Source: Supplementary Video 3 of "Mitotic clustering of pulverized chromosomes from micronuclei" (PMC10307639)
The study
The authors use human DLD-1 cells in which doxycycline and auxin (DOX/IAA) inactivate the Y centromere, so that the Y chromosome often missegregates into a micronucleus, where it can become damaged. They follow such chromosomes through cell division and test which DNA-damage-response proteins affect their behaviour.

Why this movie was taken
It is the live-cell test of depleting one such protein, CIP2A (by siRNA, according to the text). Green is sfGFP recruited by dCas9–SunTag to the DYZ1 repeats of the Y chromosome long arm; unbound sfGFP carries a nuclear localization signal and gives diffuse green. Red is H2B–mCherry (chromatin). Single panel, with no printed clock or scale bar. The methods give 5 min between frames, a 60x objective and projections of 11 planes 0.5 µm apart; the timing is not confirmed for this file. It is not stated whether a cell-cycle inhibitor was used in this recording.

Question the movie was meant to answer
In a cell depleted of CIP2A, how does the labelled Y chromosome signal behave over time, in number, position and spread, before and after the cell enters mitosis?

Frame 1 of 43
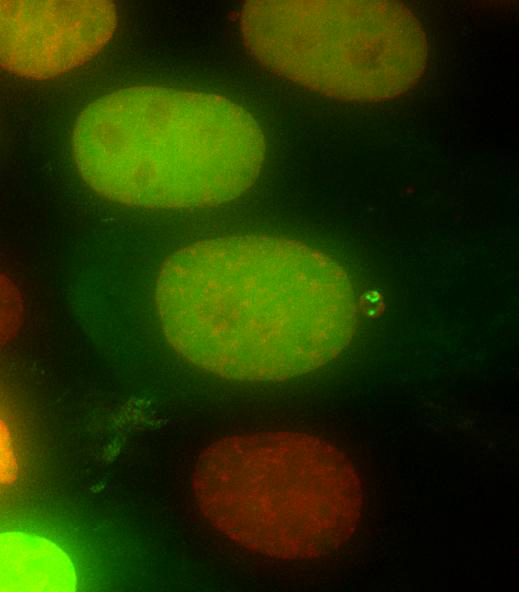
The central cell is on the verge of mitosis and holds its Y chromosome outside the main nucleus, in a small micronucleus beside it. dCas9–SunTag gathers sfGFP on the DYZ1 repeats there, giving two or three bright foci within a small H2B–mCherry-positive body, while the main nucleus has only diffuse NLS-sfGFP and no comparable focus. Inactivating the Y centromere prevents proper kinetochore attachment, so the chromosome can lag at division and acquire its own envelope. Such envelopes are often fragile and import-deficient in other work, which exposes the DNA to damage. The micronucleus is poor in diffuse sfGFP between its foci, which would fit weak import or rupture, but its thinness or capture of sfGFP by the repeats could also explain this.

Several foci do not prove breakage: DYZ1 is a very long array that could be folded or unevenly decondensed, though the chromosome may already be fragmented. The main nucleus is still intact and smooth-edged, but its chromatin is already patchier than in neighbouring nuclei of similar H2B–mCherry brightness, so the cell is probably in late G2 or early prophase.

In other work, CIP2A acts with TOPBP1 to tether broken DNA during mitosis and to cluster fragments from ruptured micronuclei (PMC9288427, PMC10937182). The test is whether, with CIP2A depleted, Y pieces disperse once the micronuclear envelope stops confining them. Neighbouring nuclei differ in diffuse sfGFP, probably reflecting variable reporter expression.

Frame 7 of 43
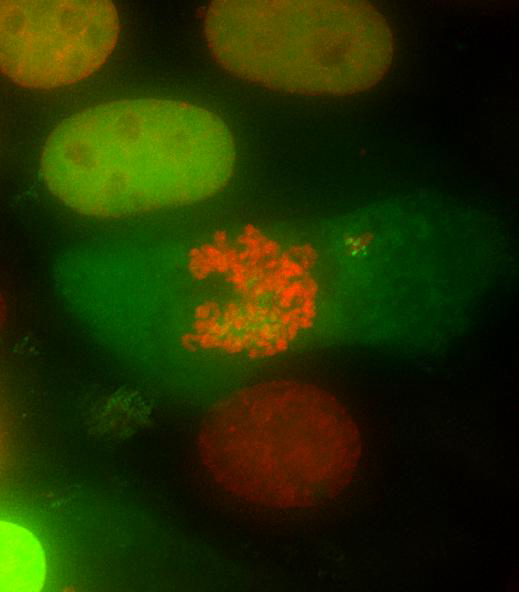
The cell goes through prophase into prometaphase, and the Y chromosome loses its compact, round confinement. H2B–mCherry chromatin condenses into threads, the nucleus indents on the side away from the micronucleus, and then the envelope opens. NLS-sfGFP starts to leak into the cytoplasm at frame 6 and floods it by frame 7, and the chromosomes gather into a horseshoe. Centrosomes and dynein pulling on the envelope probably make the indentation, and the horseshoe's gap may hold part of the spindle.

The micronucleus keeps a round outline through frame 6, when the main nucleus is already leaking, and its DYZ1 foci change position inside it, grouped centrally at frame 3 and lying along the H2B-positive rim at frames 4–6. By frame 7 it is an irregular cluster of about five smaller foci, most of them much dimmer, mixed with H2B, suggesting that its envelope has also disassembled. The cluster stays apart from the other chromosomes, as expected without working kinetochores. More foci fit released fragments, but unfolding is possible, and they have not yet dispersed.

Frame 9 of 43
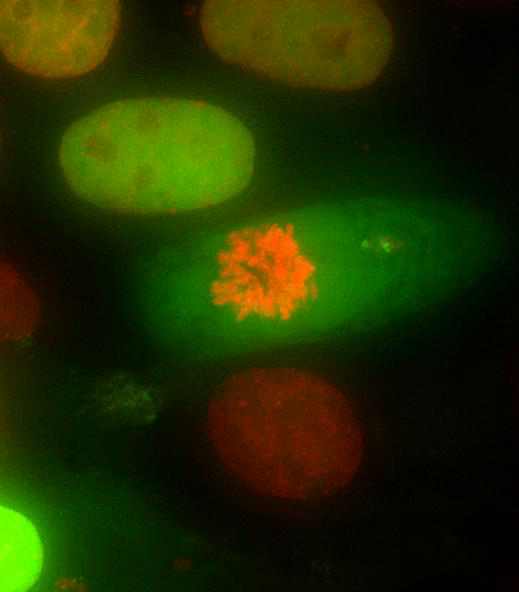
The cell progresses through prometaphase as its spindle gathers the main chromosomes, while the Y chromosome is left out. By frame 8 the H2B–mCherry horseshoe has closed into a tighter rosette with a small central hole, and by frame 9 the arms point outward more clearly. In other cells, such rosettes form when kinetochores attach around the spindle and chromokinesins push arms outward; the hole probably marks the spindle, viewed roughly end-on. The cell also retracts its side away from the Y, and the diffuse sfGFP brightens around the rosette, fitting partial rounding and thickening.

The Y cluster changes mostly by frame 8, from a roughly round patch to a short, stretched row of DYZ1 foci and H2B, and stays so in frame 9. Cytoplasmic flow or microtubule contact could spread loose fragments this way, but a continuous, unfolding chromosome could look the same. The foci remain neighbours, so loss of confinement has so far allowed only modest spreading, without wide dispersal.

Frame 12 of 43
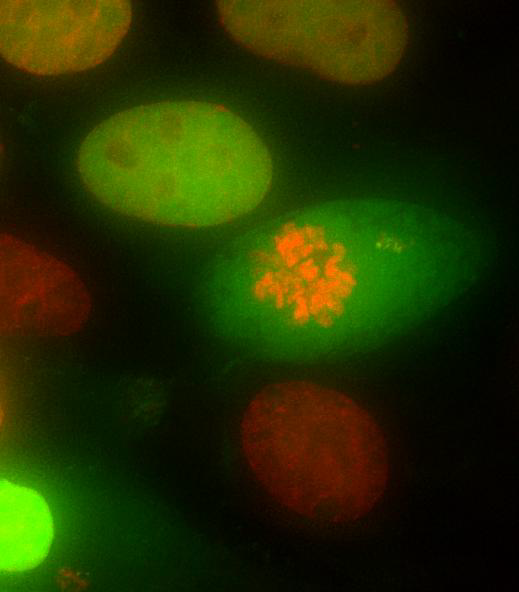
The cell is still in prometaphase and keeps rounding up, while the Y chromosome remains off the spindle. The end of the cell away from the Y retracts steadily and the opposite tip shortens slightly, carrying the main chromosomes closer to the Y cluster; the smaller gap therefore probably reflects rounding rather than Y capture. The H2B–mCherry rosette rearranges without forming a clear bar-like plate: its ring is open at frame 11, then breaks into looser clumps with chromatin in the centre by frame 12. Chromosomes may still be reorienting on an unstable or tilted spindle, although a plate viewed end-on could also look ring-like, and an undisclosed inhibitor cannot be excluded.

The DYZ1 foci shift from a row at frame 9 to a wider, gapped patch at frames 10–11, then to a small speckled group of dimmer dots. These rearrangements fit loosely associated pieces or a flexible chromosome, but the foci still stay together, so wide dispersal has not occurred. Focus could contribute to the dimming.

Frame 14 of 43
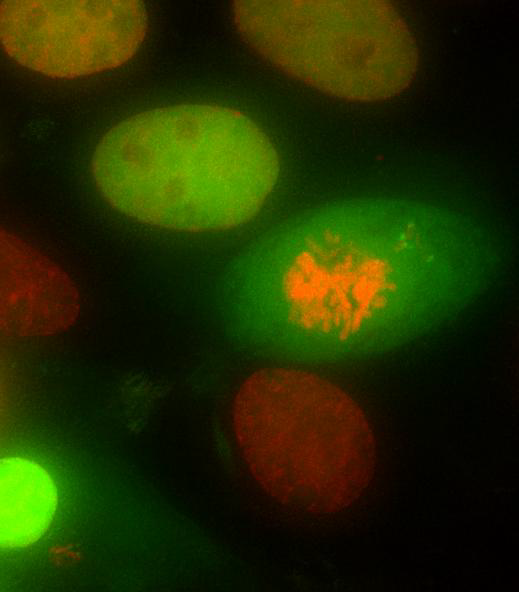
The Y chromosome material begins to come apart, the clearest loosening so far. At frame 13 the group is still compact, with DYZ1 foci on the side nearer the main chromosomes and H2B-rich, DYZ1-poor chromatin beside them. By frame 14 the foci form an uneven, stretched string, and at least one sits apart toward the cell's far tip, with only faint H2B–mCherry in the gap. Separated fragments would behave this way if little held them together, as expected without CIP2A–TOPBP1 tethering. A thin chromatin link could still join them, however, and the spread remains local to one side of the cell.

The main chromosomes keep rearranging in prometaphase: the rosette's hole reopens at frame 13, then the mass becomes denser with arms projecting outward, but no clear plate forms. Its edge now lies closer to the Y material as the opposite end of the cell continues retracting. The Y foci stay outside that mass, so there is still no sign of spindle capture.

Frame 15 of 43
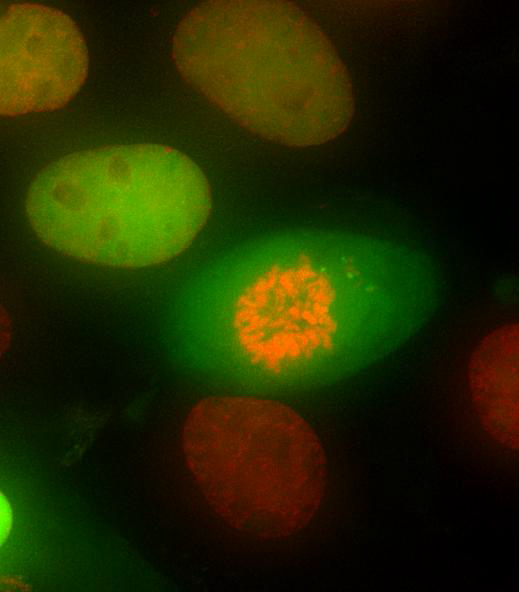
The Y chromosome material loosens further, extending the separation first seen in frame 14. The DYZ1 foci now form three groups: one dot touching the edge of the main chromosomes, a central group still associated with H2B–mCherry, and one or two dots toward the cell's far tip, with little H2B visible between them. The string spans somewhat more than before, so its two ends are moving apart. This fits separate fragments drifting in cytoplasm without CIP2A to hold them, although a thin chromatin link too faint to see is not excluded. The dot nearest the main chromosomes may have hitched onto a chromosome arm or may only overlap it in projection.

The main chromosomes return to a rounder rosette with radiating arms and a looser centre, so the dense mass of frame 14 was a passing rearrangement. The cell has still not formed a clear bar-like plate. All nuclei shift together, so the displacement of the whole cell is not migration.

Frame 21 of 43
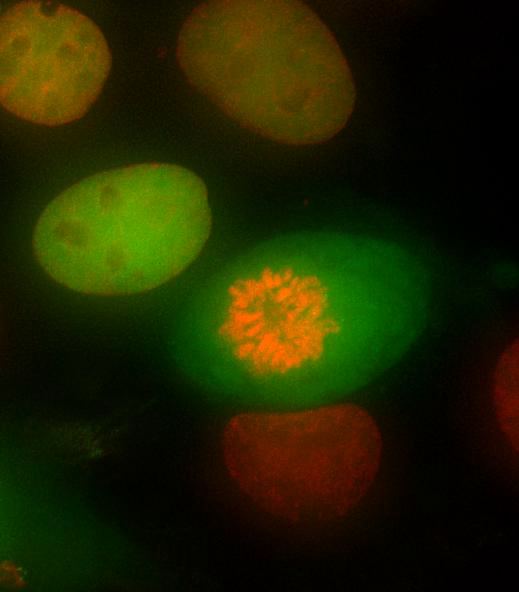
The dividing cell remains in prometaphase or an unaligned metaphase, and its Y material comes up against the main chromosomes. The outlying DYZ1 foci do not keep spreading: at frames 16–17 a few dots and a little H2B–mCherry sit close to the rosette's edge, and one dot at frame 16 lies over the rosette itself, so the separation in frames 14–15 was not the start of steady dispersal. Distinct foci are hard to find at frame 18. A single weak dot then appears at the rosette's edge at frame 19, a faint H2B-bearing patch lies beside it at frame 20, and a weak dot may touch the edge at frame 21. Poleward flow or contact with chromosome arms could have carried the fragments there. Their fading probably reflects overlap or movement out of the thin imaged volume as the cell rounds, rather than DNA loss; bleaching is too small to explain it, since a neighbour's diffuse sfGFP falls by less than a tenth.

The rosette persists with radiating arms and an open centre, fitting an end-on plate or a monopolar spindle. No anaphase by 14 frames after envelope opening suggests a slow mitosis, perhaps because chromosomes are not yet all attached; an inhibitor cannot be excluded. The rounding cell probably presses on its neighbour below, whose nucleus flattens and then dents slightly.

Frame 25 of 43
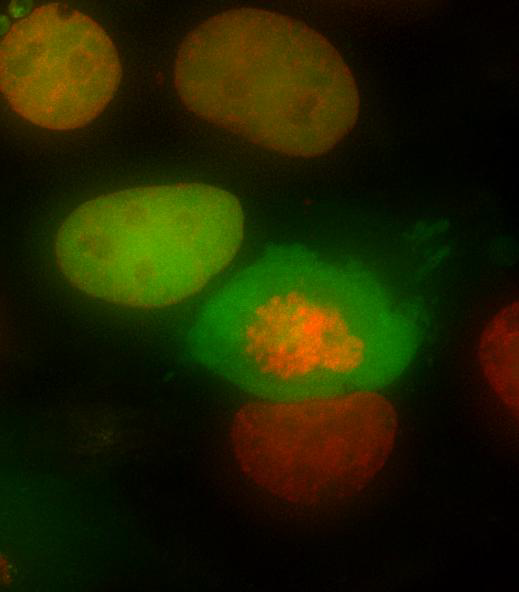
The cell appears to enter anaphase, probably with its spindle tilted toward the viewing axis, so the two chromosome sets overlap in projection. The rosette is compact with radiating arms at frame 22, broadens into clumps at frame 23 and shortens into a denser oval at frame 24. By frame 25 H2B–mCherry shows a mottled mass, a bright zone of overlap and a smoother, rounded lump projecting toward the cell's far tip, and the cell edge beside that lump is slightly notched. A second set emerging from beneath the first, with a furrow starting next to it, would look like this; no pair of parallel plates is seen side by side, so exit without full separation is not excluded at this point. The cell edge also turns ragged and blebbed from frame 24 and leaves bright remnants at the far tip. A cell dividing normally in a companion recording shows a similar ragged edge after anaphase, so this probably reflects cortical activity of mitotic exit. Diffuse sfGFP still fills the cytoplasm, so clear nuclear import has not resumed.

One small, faint DYZ1 focus, with a wisp of H2B–mCherry, lies just outside the rosette's far-tip edge at frame 22 and at that chromatin edge at frame 23, supporting the view that the earlier fading was not DNA loss. None is distinguishable at frames 24–25, so whether the Y material travels with either set is unresolved.

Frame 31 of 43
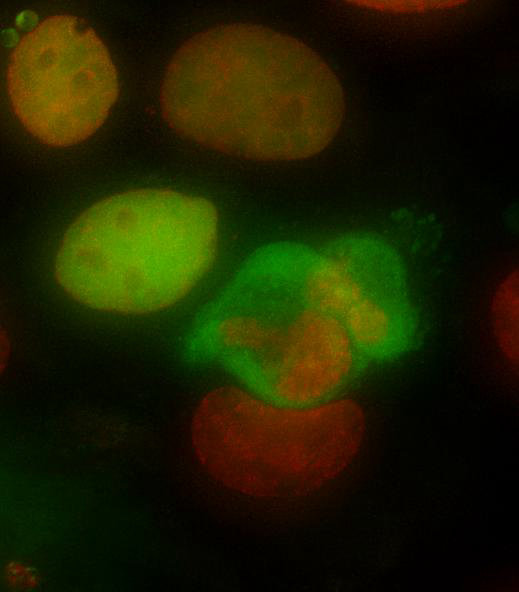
The cell cleaves in two, and its cleft runs between the main chromatin mass and a separate lump, as expected after an anaphase largely stacked along the viewing axis. At frame 26 the lump lies apart from the main mass and the cleft becomes clear; by frame 27 the furrow is deep, probably driven by a RhoA-controlled actomyosin ring. A fainter band of H2B–mCherry joins the main mass to the lump across the cleft at frame 26 and belongs to the smaller cell body by frames 28–29; it could be trailing chromosomes, or part of the second set seen in overlap. Two unequal-looking cell bodies follow, though tilt could exaggerate this, and final abscission is not shown.

From frame 28 the H2B–mCherry chromatin dims and smooths as it decondenses into lobed masses: a large body with a side lobe in one daughter, and two adjoining lobes in the other. Poorly aligned chromosomes or a multipolar spindle could cause this lobing. Diffuse sfGFP rises slightly over the smaller daughter's lobes by frames 30–31, perhaps early nuclear import or overlying cytoplasm; the larger nucleus still excludes it.

No DYZ1 foci are distinguishable, so how the Y material was shared remains unknown. The larger daughter's curved edge fits the neighbour's deepening nuclear indentation, suggesting compression.

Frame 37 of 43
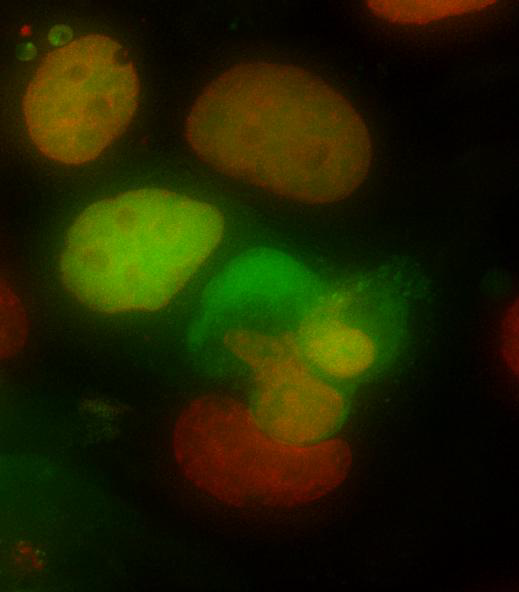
Both daughters are rebuilding import-competent nuclei, but at different rates. In the smaller daughter, NLS-sfGFP concentrates in one rounded chromatin lobe while the surrounding cytoplasm dims, clearly by frames 35–37. This supports the early import suspected at frame 31 and implies a sealed envelope with working pores. Its other lobe thins into a faint, granular H2B–mCherry extension beside the rounded one, through decondensation, merging or a change of focus.

The larger daughter's nucleus gains sfGFP more slowly, mainly from frame 35, and keeps its side lobe on a chromatin neck, so its irregular shape has persisted into early G1. A chromatin-free dome of cytoplasm beside it stays bright, perhaps because import is incomplete or because the dome is thick or partly cut off as a separate body. As this nucleus moves against the neighbour below, the neighbour's nucleus stays bent around it as a crescent.

No compact DYZ1 cluster reappears. From about frame 35 a few sfGFP specks appear at the tip of the smaller daughter's faint chromatin extension. Y fragments or other small pieces of chromatin in their own envelopes could look like this, but sfGFP aggregates or membrane debris are equally possible, so inheritance of the Y remains unresolved.

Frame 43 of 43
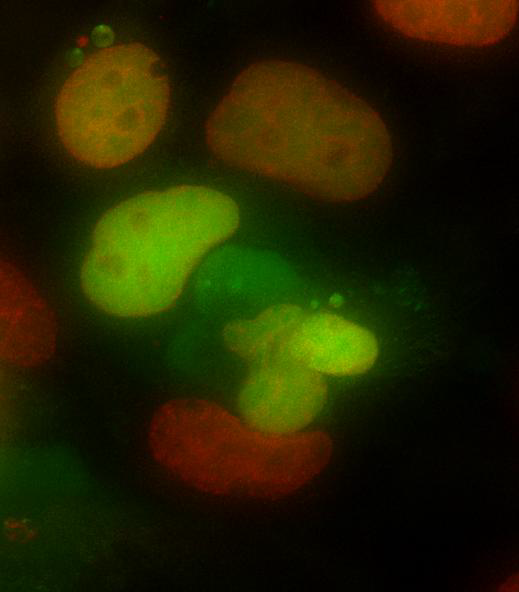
Both daughters now have import-competent nuclei, the larger one catching up after its sister. NLS-sfGFP rises in its main nucleus and side lobe, mostly over frames 40–43, while the cytoplasmic dome dims and flattens. This favours slower import over the dome being a cut-off body, although thinning during respreading could add to the dimming. The side lobe also fills with sfGFP, so its envelope is probably sealed, but the nucleus has not rounded up. The smaller daughter's nucleus enlarges and brightens further.

The neighbour beside the dome acquires a concave nuclear edge, probably from crowding, while the lower neighbour's nucleus remains indented where the larger daughter's nucleus rests against it.

No compact DYZ1 cluster returns. The specks beside the smaller nucleus become round bodies that brighten as the nuclei do, and the largest also carries weak H2B–mCherry. A tiny import-competent micronucleus would look like this, but round bodies beside a distant interphase nucleus look similar and also carry some H2B signal, so vesicles or debris remain possible and nothing ties the bodies to DYZ1. Dots in the dome remain ambiguous. The movie therefore shows limited loosening of the Y during mitosis, consistent with lost tethering, but leaves its inheritance unresolved.

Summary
Inactivating the Y centromere leaves the Y chromosome without reliable spindle attachment, and this cell, in late G2 or early prophase, holds it in a micronucleus beside a nucleus that concentrates NLS-sfGFP. Times assume 5 min per frame, which is unconfirmed. By frame 7 (about 30 min), the nuclear envelope has opened, sfGFP has flooded the cytoplasm and the micronuclear Y has lost its round confinement. The main chromosomes then form a persistent rosette, while the DYZ1 foci stay outside it as a local group no wider than the former micronucleus until frame 13, loosening into three groups about two micronucleus diameters across by frame 15 (70 min). The foci next appear close to the rosette's edge and fade, and none is distinguishable from frame 24 (115 min). Two overlapping chromatin masses at frame 25 (120 min) point to anaphase tilted toward the viewing axis, and the cell cleaves at frames 26–27 (125–130 min). Its daughters decondense lobed chromatin and regain sfGFP import, clearly in the smaller by frames 35–37 (170–180 min) and in the larger by frames 40–43 (195–210 min).

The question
The movie answers this partly. Before mitosis, the Y chromosome shows two or three foci confined to one micronucleus (frame 1). After envelope opening, it appears as about five, mostly dimmer foci (frame 7) that stretch, regroup and separate modestly, most clearly at frames 14–15. In the companion recording of a clustered Y (Supplementary Video 2), the micronuclear Y instead condenses to one or two adjoining bright foci that hold together until anaphase, when a few dots separate near one chromosome set. The looser, multiple foci here fit fragments that have lost CIP2A-dependent tethering, as other work reports (PMC10937182), but a thin chromatin link or unfolded DYZ1 array could look similar. Spreading stays on one side of the cell and does not progress steadily: the foci lie close to the rosette at frames 16–23. Their inheritance is unresolved because none can be followed through division; small sfGFP bodies beside the smaller daughter's nucleus, the largest weakly H2B-positive, cannot be tied to DYZ1. With one cell in each condition, the movie cannot by itself attribute the spreading to CIP2A loss.

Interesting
Mitosis is long, about 95–100 min from envelope opening to cleavage, but CIP2A loss is not needed to explain it: the cell in Supplementary Video 2 takes about 17–18 frames for the same steps, against about 19 here, whereas the cell in Supplementary Video 1, whose Y starts in the main nucleus, takes about 10. This assumes equal frame intervals. A missegregated chromosome, misattachment or an undisclosed inhibitor could slow both. I am fairly sure of the frame counts but unsure of the cause. Tubulin and centrosome labels, control siRNA and checkpoint inhibition would test it.

The daughters restore NLS-sfGFP import at different times. Poorer envelope sealing or pore assembly around the irregular larger nucleus could slow it, or the smaller nucleus could be unusually quick. I am moderately confident of the difference, since thickness and focus affect brightness. Lamin B1, nucleoporin and BAF imaging with a separate import reporter would help.

The lower neighbour's nucleus flattens and dents as the dividing cell rounds, bends into a crescent beside its daughter during cleavage, and is still indented at the end. This suggests mechanical loading; the deformation is clear, but its cause is inferred. Membrane labelling, traction measurements, contractility inhibitors and lamin or damage reporters could test the force and its consequences.

